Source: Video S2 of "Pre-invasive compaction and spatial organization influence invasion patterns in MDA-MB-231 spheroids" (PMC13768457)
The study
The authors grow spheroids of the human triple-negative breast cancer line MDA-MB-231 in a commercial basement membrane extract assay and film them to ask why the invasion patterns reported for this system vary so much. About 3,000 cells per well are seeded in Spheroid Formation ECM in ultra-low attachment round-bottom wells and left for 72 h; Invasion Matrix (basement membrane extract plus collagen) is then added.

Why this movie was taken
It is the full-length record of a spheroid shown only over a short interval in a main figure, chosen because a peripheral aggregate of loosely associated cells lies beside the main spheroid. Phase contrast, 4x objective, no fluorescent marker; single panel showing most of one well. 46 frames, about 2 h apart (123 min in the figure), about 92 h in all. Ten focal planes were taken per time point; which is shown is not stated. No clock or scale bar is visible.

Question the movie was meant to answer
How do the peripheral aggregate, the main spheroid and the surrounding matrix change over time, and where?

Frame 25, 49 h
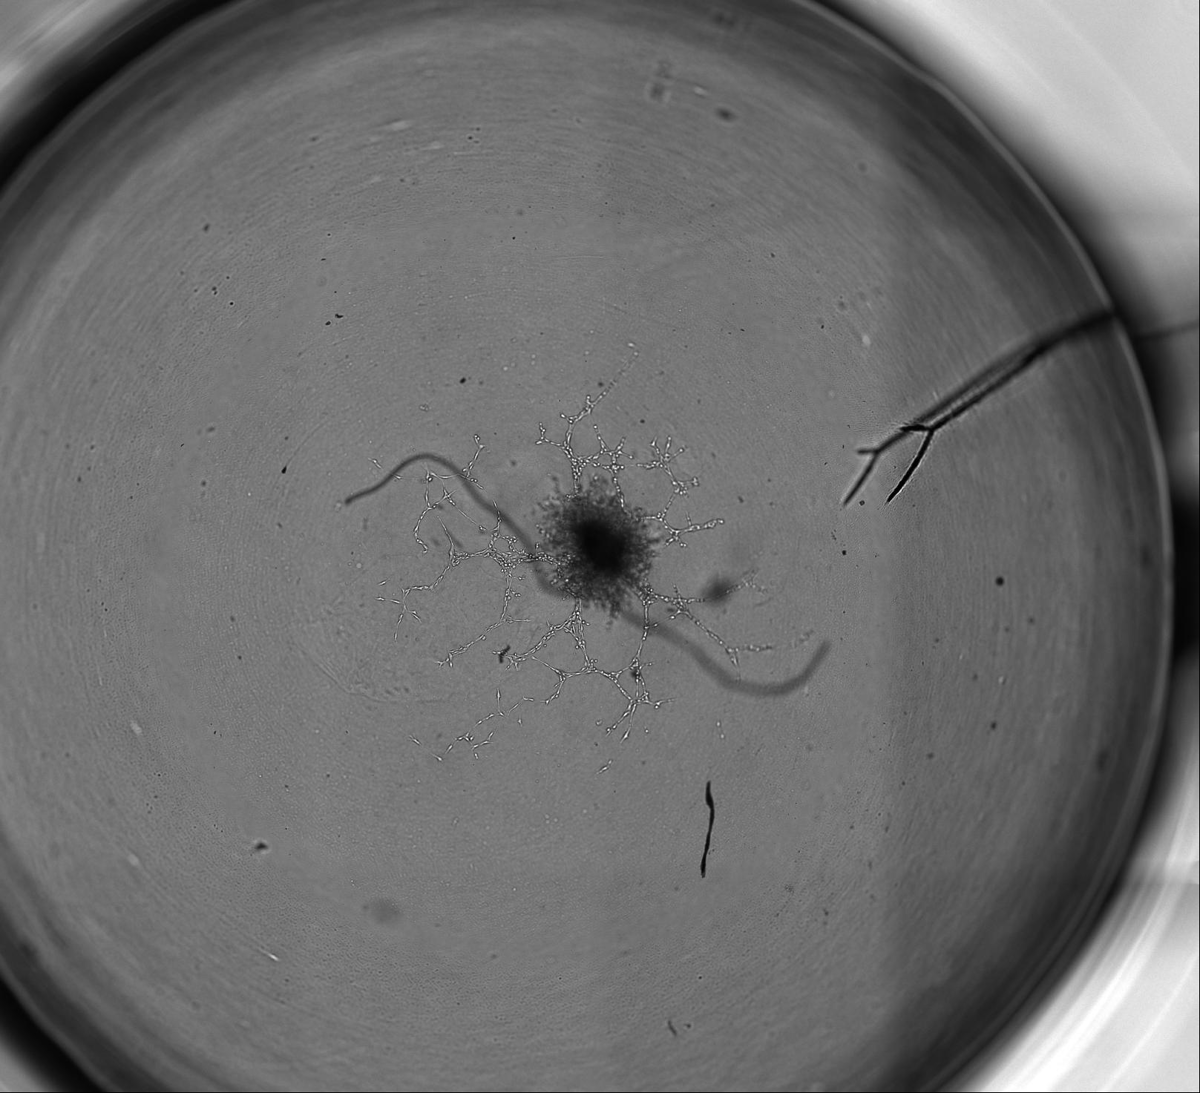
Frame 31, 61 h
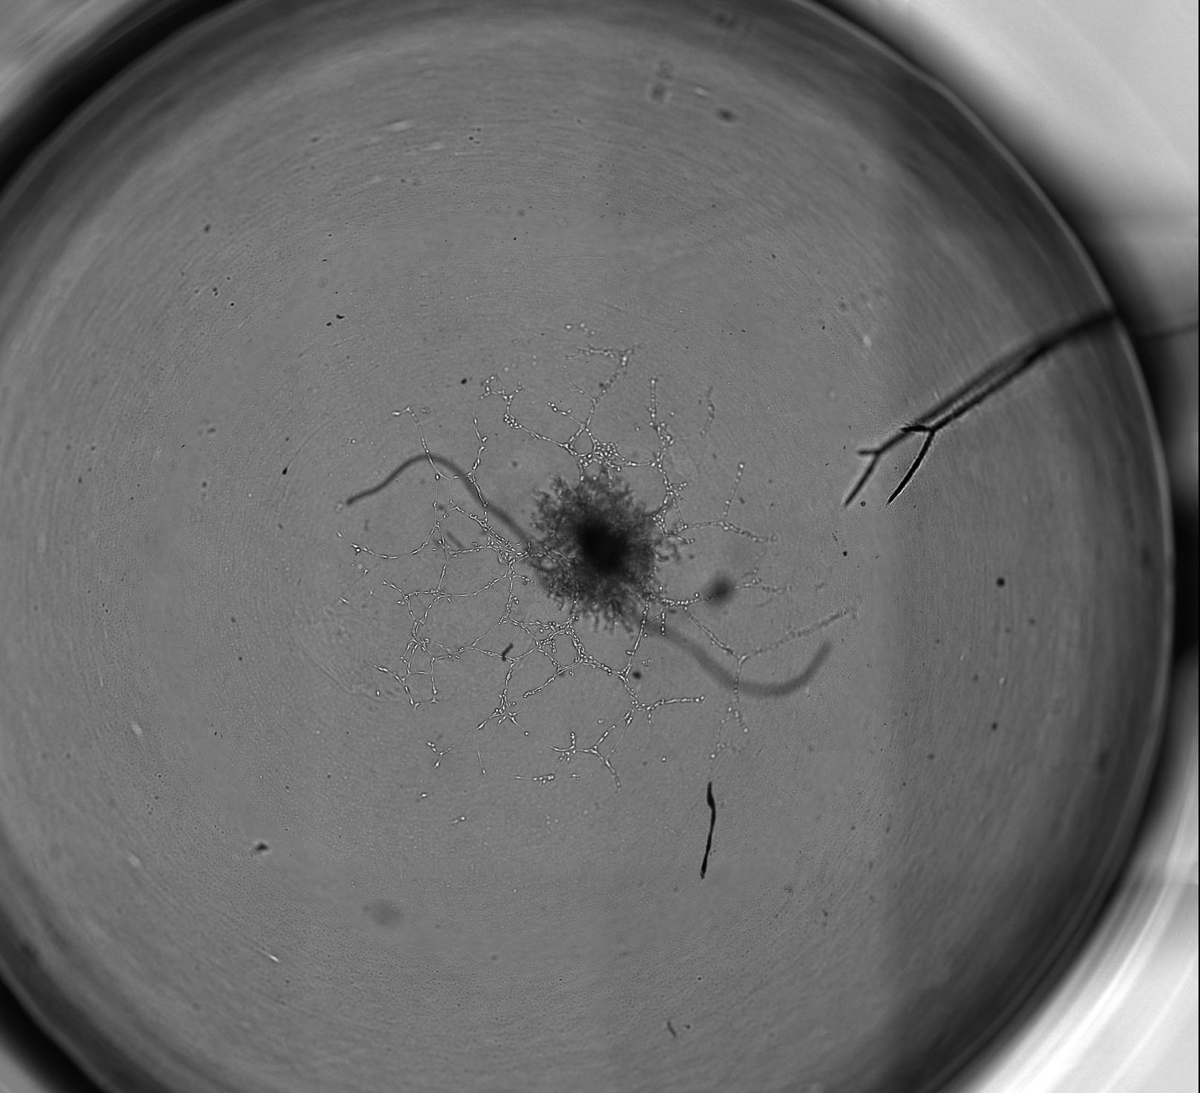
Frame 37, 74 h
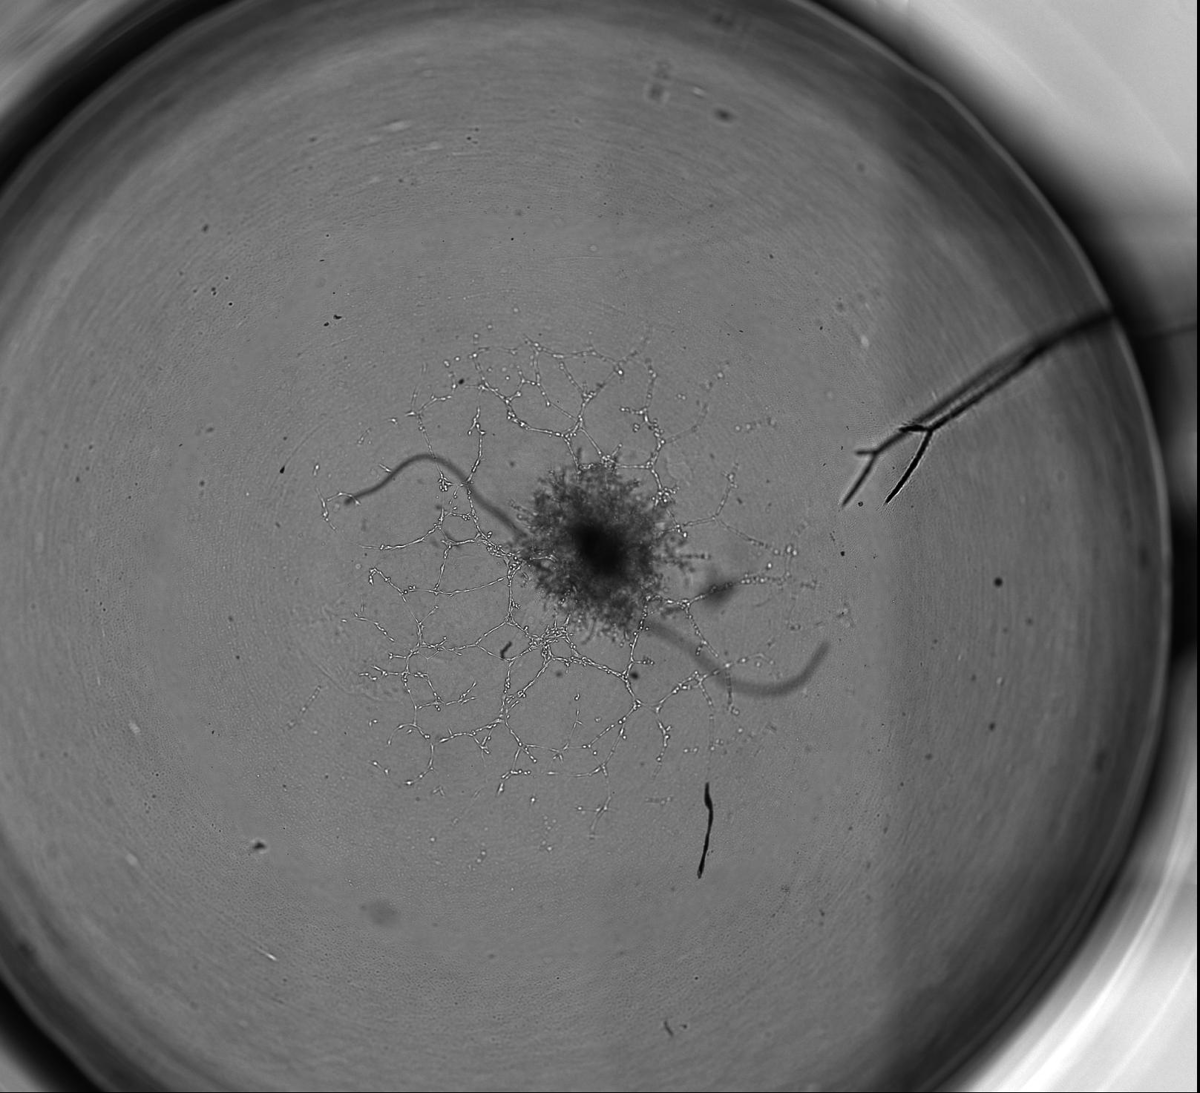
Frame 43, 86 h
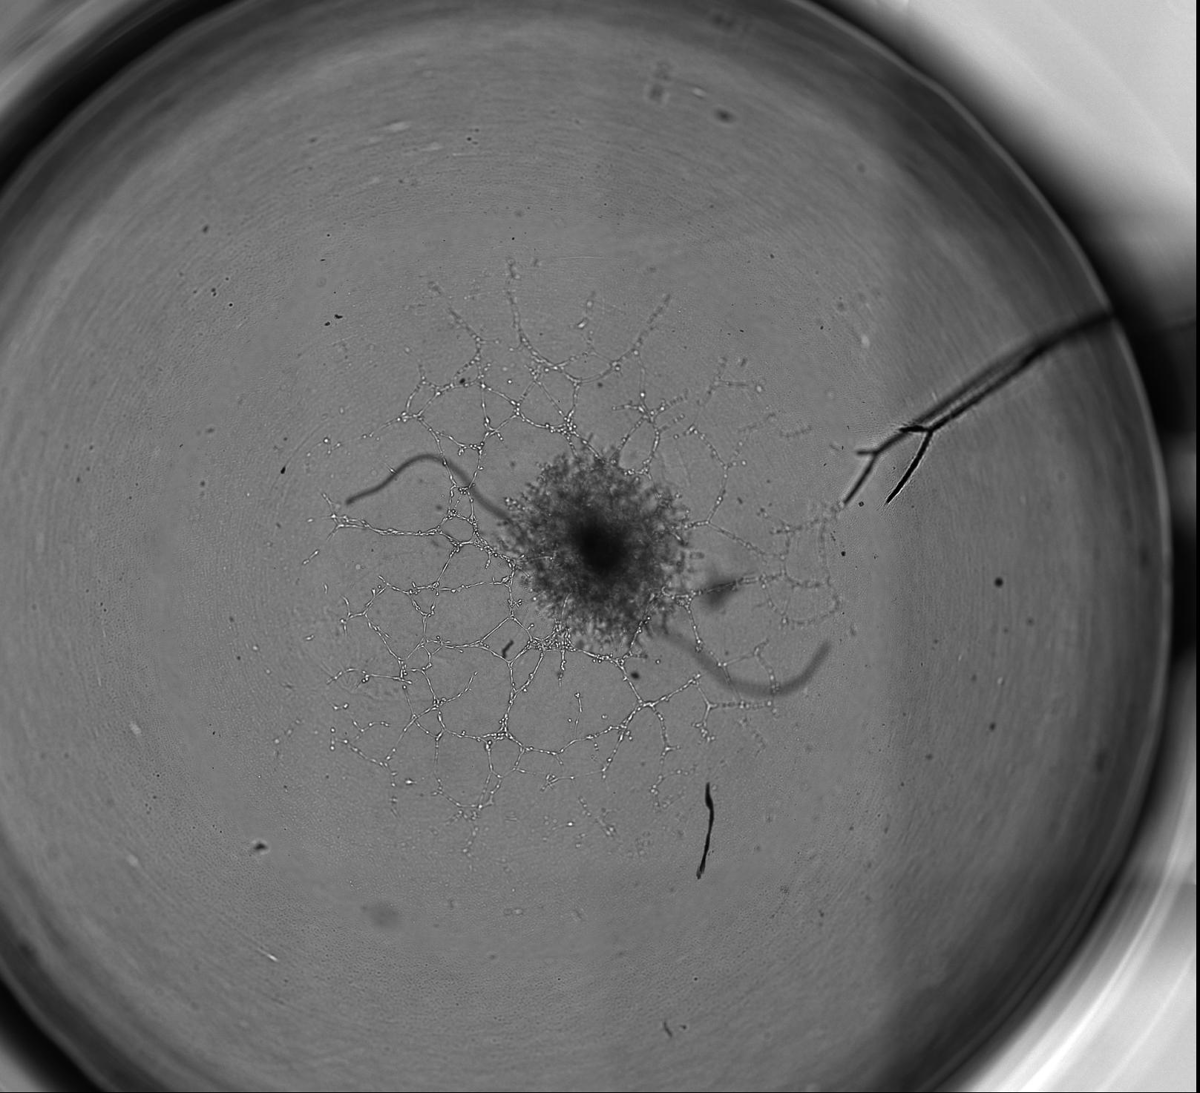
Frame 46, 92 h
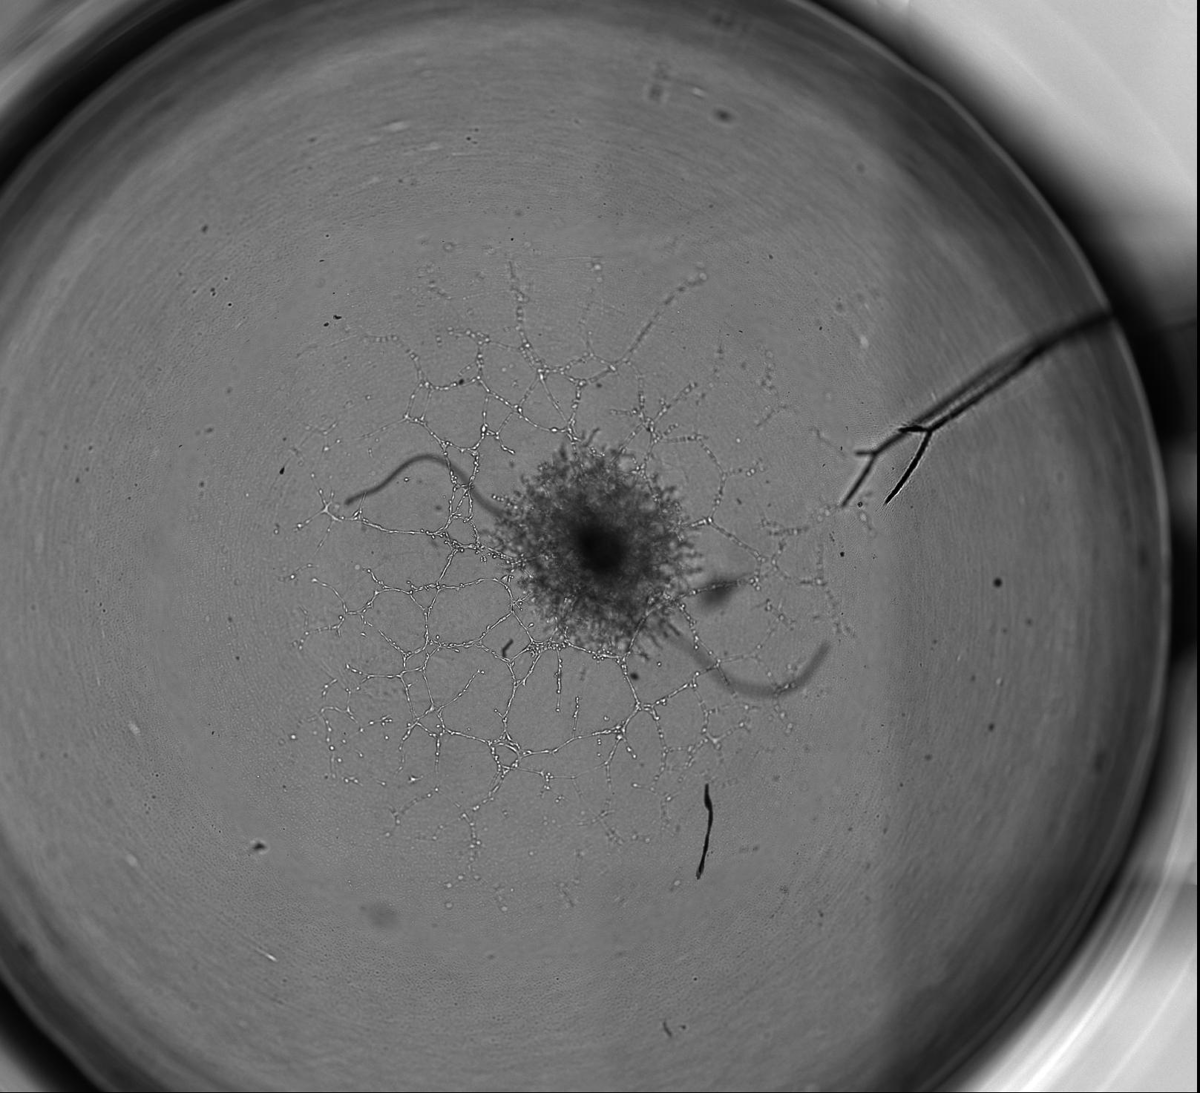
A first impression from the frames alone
Focus gradient along the forked line suggests the chains run at or near the well floor. The forked line is sharp at its inner tips and blurs toward the well wall, as expected if it follows or rests on the rising round-bottom surface. The chain cells beside the tips are sharp in the same images, while the spheroid's fringe and the long filament are blurred. The line therefore acts as an internal depth marker, independent of the authors' focal series, and puts the chains in the plane of the inner tips. Inference: the far-running network may be cells crawling along the gel-plastic interface, with the fringe being true three-dimensional invasion. Distances reached by chains would then not measure invasion through matrix.

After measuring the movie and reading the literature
Long cell chains lie on a bowl-shaped surface
The forked line is a poor depth gauge, but in the one well filmed at ten focal depths most long-chain cells (84 of 103) lie on an upward-curving surface, which suggests, without proving, that they crawl along the well floor rather than through gel.

Two tests that would settle this were not possible: imaging the plastic directly, and raising the spheroid off the floor. The main film has a single focal plane, so floor contact is inferred from another well.

MDA-MB-231 spheroids here send out a dense fringe and long beaded chains. If the chains crawl on plastic, their reach does not measure invasion through gel. The first reader argued this from a forked line whose inner tips looked as sharp as nearby cells.

That argument mostly fails. The stem does blur toward the wall (edge index 2.3 to 8.7 px), but the left inner branch is blurred and the right sharp, with a montage step between, and cells reaching the tips are soft beads beside sharp dust. The line may even lie outside the plate. Chains lose sharpness outward in this film and in two of two other time-lapses measured.

The paper's focal series gives a better test. In Video 6, chain cells are bright at low planes and dark at high ones, and the plane of reversal marks depth. After filtering, 84 of 103 cells lie within one 54-um plane of an upward bowl, 60-65 for a tilt, and at most 56 when depths are shuffled. Held-out directions favour the bowl in 9 of 9 bins. Three of three scratch-like marks, picked after viewing, reverse within about one plane of the bowl. The fringe focuses higher.

Some results go the other way. Without filtering, an iterative fit ties bowl and tilt (77 v 80 of 130), and beyond 100 px from the spheroid it gains little (54 v 47 of 84). A maximum-inlier search restores the bowl in both (97 v 72; 66 v 52 of 83). Eighteen of 19 outliers flip lower than predicted, and only 57% of bootstraps give a radius of 3-6 mm. I put an upward-curving surface at 85% and the floor at 70% in that well. A boundary between gel layers is the main rival.

The idea itself is in the paper: a web across the basal interface, and a stated inability to exclude migration at the matrix-substrate interface. What I did not find there is the depth map, or that 68 of 73 bright spots at z=0 are dark at z=9 (random 19%; reverse match 88 of 129). This questions part of the two-morphology reading of Fig 7, which I know only from its caption and Video 6, because no figure could be opened.

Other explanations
1. Chains follow a curved boundary between the two gel layers, also concave upward. SEEN for: two-step gel protocol. Against: 3 of 3 scratch-like marks share the surface and the fringe lies above it, but it is inferred that the marks are on plastic. Test needed: reflection confocal; not available. About 18%.
2. True three-dimensional invasion at scattered depths. For: 19 of 103 outliers and the tie on unfiltered points. Against: shuffled depths give at most 56 of 103 on a bowl, real 84. About 7%.
3. Montage tile offset, plate tilt or field curvature. For: brightness step beside the fork, tile-dependent drift. Against: tilt alone fits worse in all filtered sets and misses the third mark by 2.6 planes; field curvature would move marks and cells together and is not fully excluded. About 5% for the chain bowl, about 50% for the left/right difference between fork tips.
4. The forked line is a strand, crack or scratch on the outside of the plate. For: streak beyond the rim, sharp branch near blurred cells. Against: nothing decisive. About 45%; leaves the Video 6 result untouched.

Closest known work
PMC13768457 (source, opened in text): nearest result; same basal web and same caveat. Left as new: a depth map of chain cells in one well (84 of 103 on a bowl) and the match of bright and dark chain cells across planes (68 of 73). PMC8378843 (opened at passages): A549 lung cancer spheroids migrate differently on plastic and on collagen; same idea that substrate matters, but spheroids sit on the surface and no depth is mapped. PMC10753497 (not opened, listing only): tumour cells in a cleft between collagen lattices; interface migration in another geometry. Six searches of titles and abstracts found nothing closer.

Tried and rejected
Motion of the fork against dust and floor: all plate-fixed, no discrimination. Unfiltered first bowl fit: meaningless radius, R2 0.39 equal to a tilt. Robust R2 on all 109 loosely filtered cells: bowl 0.27, tilt 0.40, driven by outliers although the median residual favoured the bowl (18 v 42 um). Cut beyond 100 px: weak with the iterative fit, restored with maximum-inlier search. Whole-region z0/z9 correlation 0.06. Dust spots as an outer-plate reference: focus at different planes, not one surface. Figure viewing refused.

